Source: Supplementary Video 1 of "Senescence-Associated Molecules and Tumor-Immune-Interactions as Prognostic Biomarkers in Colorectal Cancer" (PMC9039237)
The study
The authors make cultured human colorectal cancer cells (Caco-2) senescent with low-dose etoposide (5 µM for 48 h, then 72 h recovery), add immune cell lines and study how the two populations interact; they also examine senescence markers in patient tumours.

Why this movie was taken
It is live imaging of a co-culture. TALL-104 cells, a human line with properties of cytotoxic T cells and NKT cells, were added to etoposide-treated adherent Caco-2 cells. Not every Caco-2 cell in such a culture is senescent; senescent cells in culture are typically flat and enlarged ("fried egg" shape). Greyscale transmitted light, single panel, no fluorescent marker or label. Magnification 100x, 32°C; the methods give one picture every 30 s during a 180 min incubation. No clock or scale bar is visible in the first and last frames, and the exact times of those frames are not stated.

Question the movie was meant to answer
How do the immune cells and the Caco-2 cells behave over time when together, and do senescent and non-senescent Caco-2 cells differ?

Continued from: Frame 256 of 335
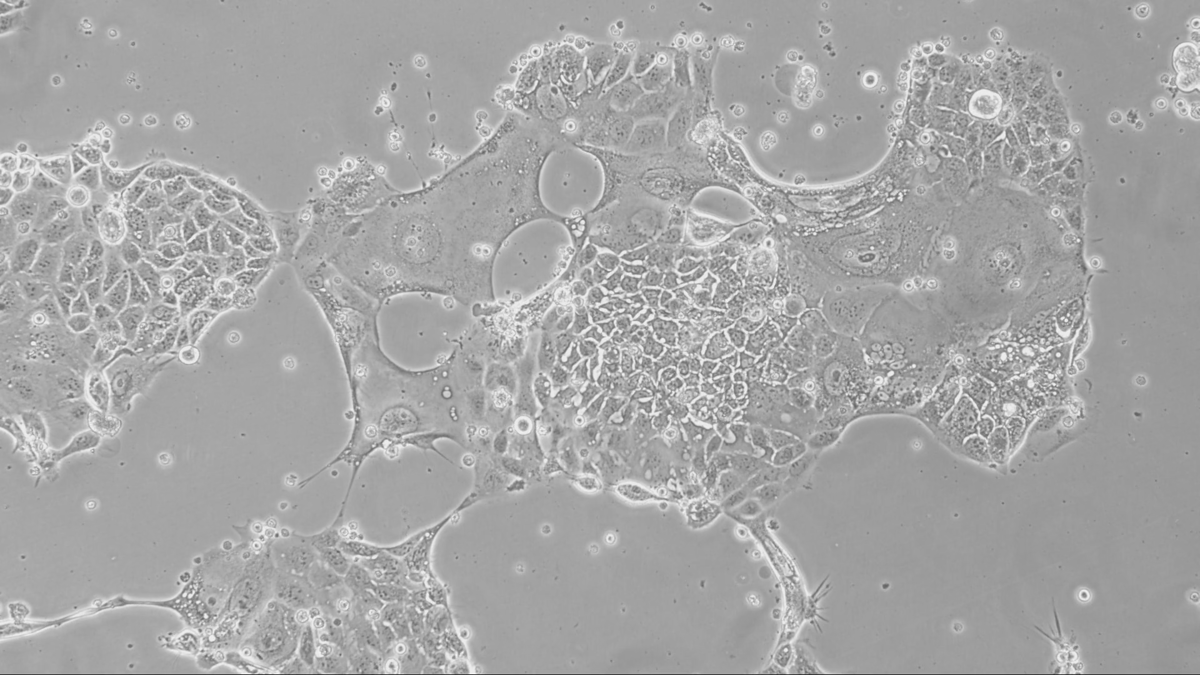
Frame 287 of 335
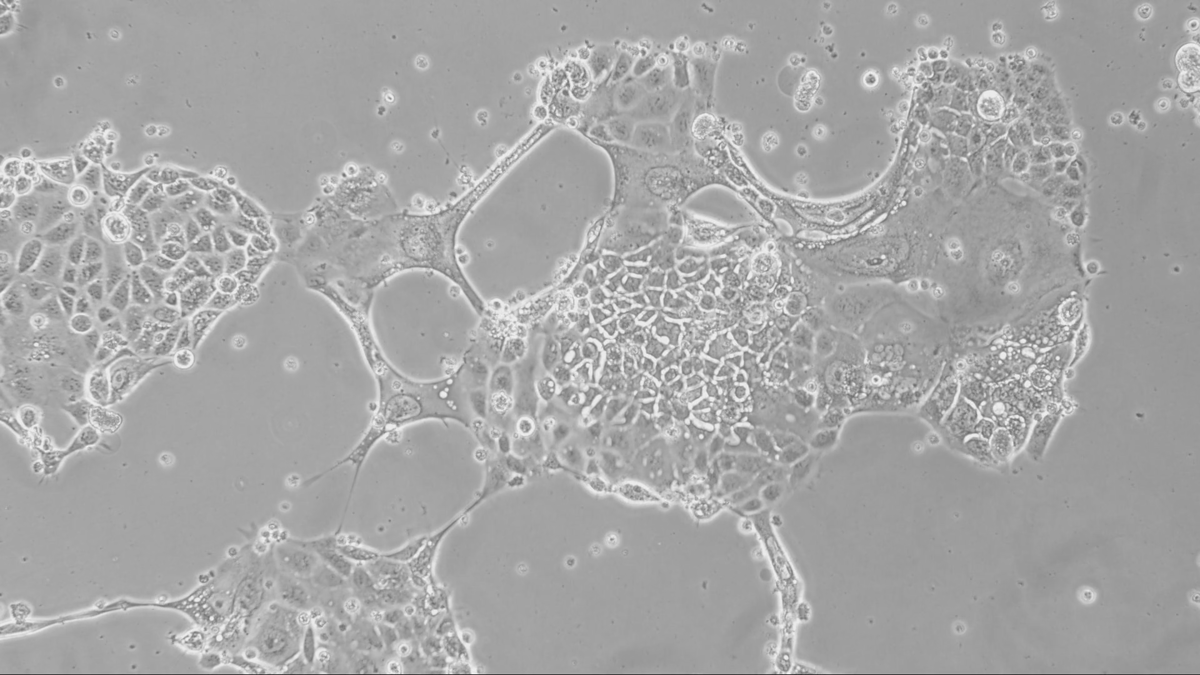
The upper left-hand giant Caco-2 cell loses its bridge to the central island, and its sheet collapses into tension-bearing arms. The strip between its two openings, anchored at the stalked vacuolated cell, snaps from one frame to the next (30 s or less at the stated rate), merging them. The cell body then draws in over the next 10 minutes or so, leaving narrow, straight cables to the remaining anchors. Sudden rupture followed by slower recoil suggests that load passes to fewer contacts, probably with actin bundles aligning along the arms. Its nucleus becomes more compact but stays visible, as does that of the lower giant cell, so neither is clearly dead.

The strip below the main island loses its spikes and becomes a smoother cord. The isolated spiky cell at lower right is gone, having detached or retracted out of view; its fate is unknown.

The upper giant cell settles as a taut arc and splits lengthwise into bands with small gaps between them. Within the central island, borders between compact cells brighten and widen, perhaps as cells shrink apart, though focus contributes. The right-hand giant cell still carries lymphocytes and remains spread, again separating contact from collapse.

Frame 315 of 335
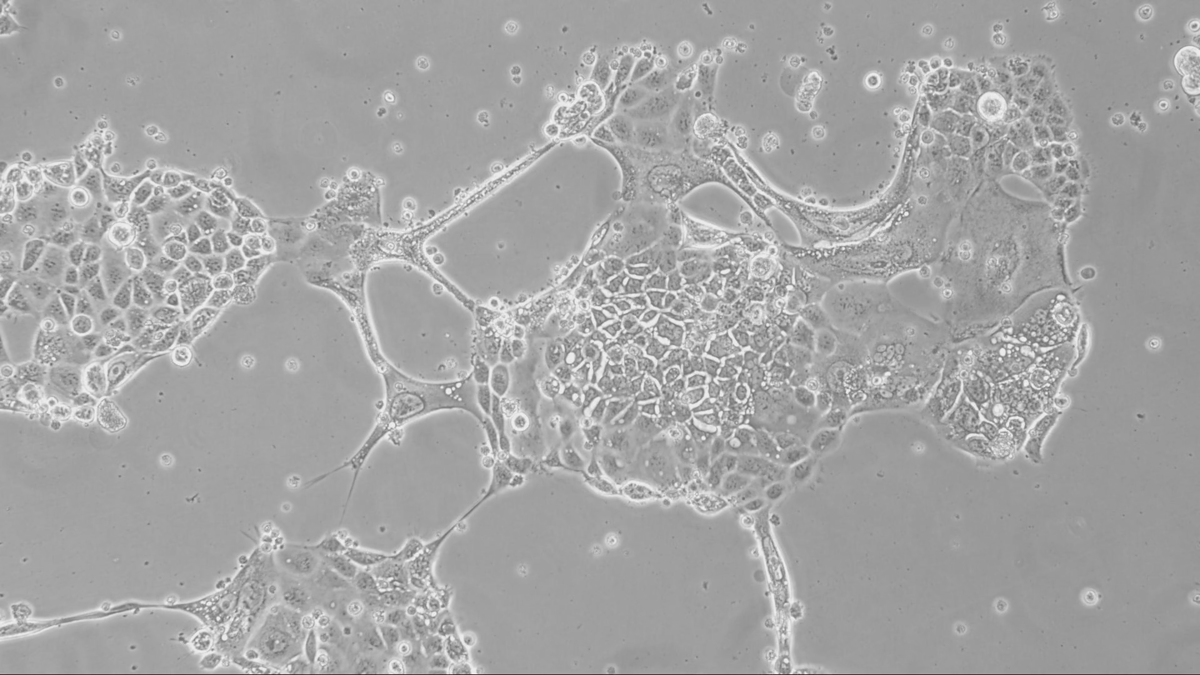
The right-hand giant Caco-2 cell, the one that had stayed spread, now starts to retract too. Over about 14 minutes (if frames are 30 s apart), its free margin bows into a taut arc, and openings appear where it meets the upper compact island and its neighbours on the island side. This suggests the same process as on the left, with contractile load outlasting junctions and focal adhesions. My contrast between lymphocyte contact and collapse is therefore weaker: this cell may simply have been slower, or contact may have a delayed effect. Its nucleus remains visible.

The upper left-hand giant cell keeps shrinking steadily into a granular node between its cables, and its nucleus can no longer be clearly outlined, so early death is possible. The lower one changes less and keeps a visible nucleus.

Compact cells contract as well: the left island's lower tip draws in, and cells along the central island's left edge narrow and separate. Retraction is thus not restricted to senescent-looking cells, which leaves a general culture stress plausible.

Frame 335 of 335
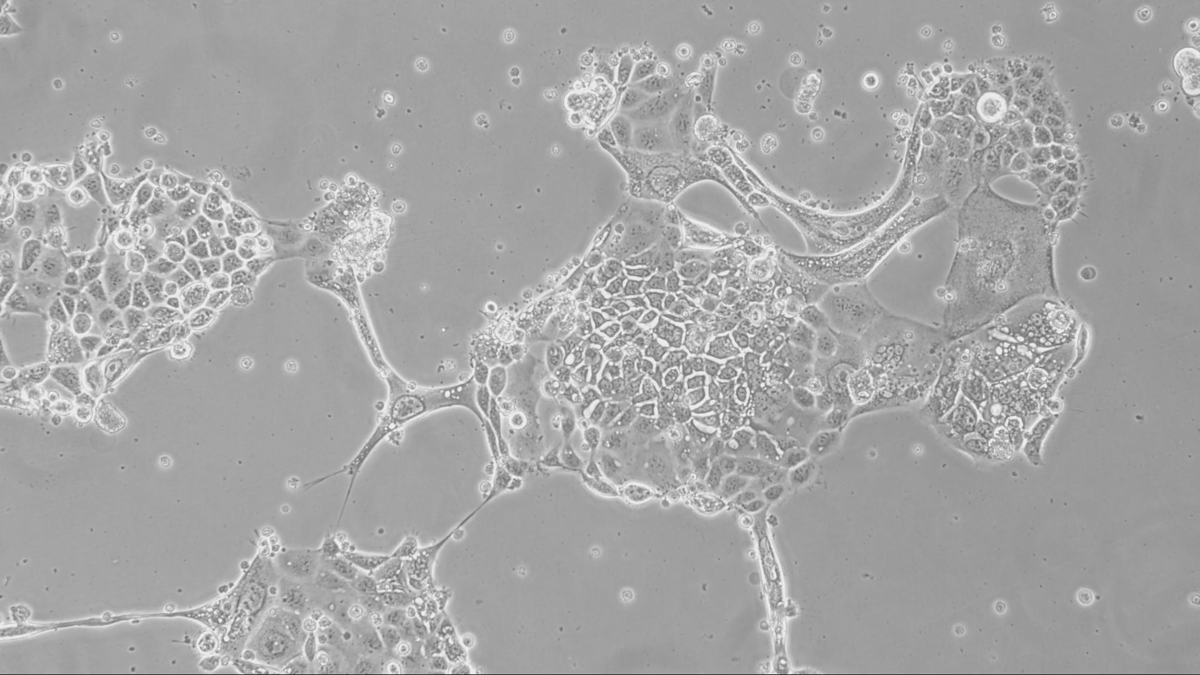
The upper left-hand giant Caco-2 cell fails mechanically: its cable to the central island lets go first and the one to the upper island follows in the next frame (about 30 s, if frames are 30 s apart). The cell snaps back onto its left neighbour and is a lumpy, bright, granular mass within about a minute. The cell cluster at the far anchor recoils and rounds up too, showing the cable was loaded at both ends. Losing one arm probably overloaded the other. With no visible nucleus, death or detachment-induced apoptosis is plausible but unproven. The lower giant cell keeps its remaining arms and a visible nucleus.

The right-hand giant cell tears away from its elongated neighbour over about 4 minutes, so a small opening becomes one of the largest in the sheet. The neighbour is drawn into a narrow band against the upper arc, while the right-hand cell stays stretched between the two islands and its nucleus becomes harder to outline. Gaps also open within the compact left island, so the tension reaches both cell types.

The movie ends with widespread retraction, greatest in giant cells, but without demonstrating lymphocyte killing or preference: a no-lymphocyte control and death marker would be needed.

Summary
Caco-2 cells hold their shape by balancing actomyosin tension against adhesions to substrate and neighbours. Over about 167 min (if frames are 30 s apart), that balance fails. At first, giant, presumably senescent cells lie spread among compact islands, with small round cells, probably TALL-104, scattered throughout. By frame 85 the giant cell at the upper free edge has a taut concave rim, and by frame 127 (63 min) other giant cells' thin margins draw in and island edges become taut. From about frame 198 (99 min) retraction speeds up in many places at once, several-fold at some margins, just as the whole field shifts. By frame 217 (108 min) giant cells part from their neighbours, the cell below the main island narrows, and the isolated one at lower right has shrunk to a spiky remnant. By frame 256 (about 128 min) rounded openings perforate the sheet, the upper giant cell is a slung arc, and the lower left-hand giant cell hangs from strands. At the end, the upper left-hand giant cell has collapsed into a granular mass, others are cables or star shapes, and one at right remains stretched between islands. Compact islands mostly persist, but their cells shrink apart. Slow loading, then breaks within a single frame interval and recoil, suggest successive adhesion failure under tension.

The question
Partly. Giant and compact Caco-2 cells behave differently: giant cells lose most of their spread area and junctions, whereas compact cells contract less and mainly stay in islands (compare frames 1, 127, 217, 256 and 335). Shape is the only evidence of senescence, however. The small round cells settle, cluster, shift locally and sometimes leave; they occur on both cell types, on bare substrate and along island edges. Early on, more of those on cells stay in place than of those on bare substrate. I saw no clear preference, and no contact followed reproducibly by target death. The right-hand giant cell carried lymphocytes yet stayed spread until about frame 295. The acceleration near frame 198 coincides with a field shift and faster drift of suspended particles, so a disturbance or uneven frame spacing may contribute. Lymphocyte attack, soluble factors and culture stress all remain possible causes without a lymphocyte-free control.

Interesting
1. Small round cells accumulate mainly along the upper free margins of several islands (frames 127 and 217), far less along the lower ones. Suspended particles drift toward these margins throughout, and between frames 43 and 196 about nine in ten moving round cells on bare substrate go the same way. This fits drifting cells being caught by the layer, rather than directed homing. Fairly high confidence; track cells after rotating the dish, and compare with inert beads.

2. Openings between giant cells grow smooth and rounded (frame 256), then merge or become spans between cables. Tissue tension may overload large, thin cells first, making them weak points in the sheet. Fairly confident about tension, less about senescence as the cause; test with blebbistatin, laser cutting, traction force microscopy and a senescence reporter.

3. Compact cells in the central island separate along widening bright borders while remaining together (frames 256 and 335). This could mean shrinkage with weakened cadherin junctions, perhaps from cytokines, medium or cooling. Low confidence, because focus contributes; image labelled E-cadherin and cell volume at 32 and 37°C, with and without TALL-104 cells or their conditioned medium, adding caspase and membrane-integrity dyes.

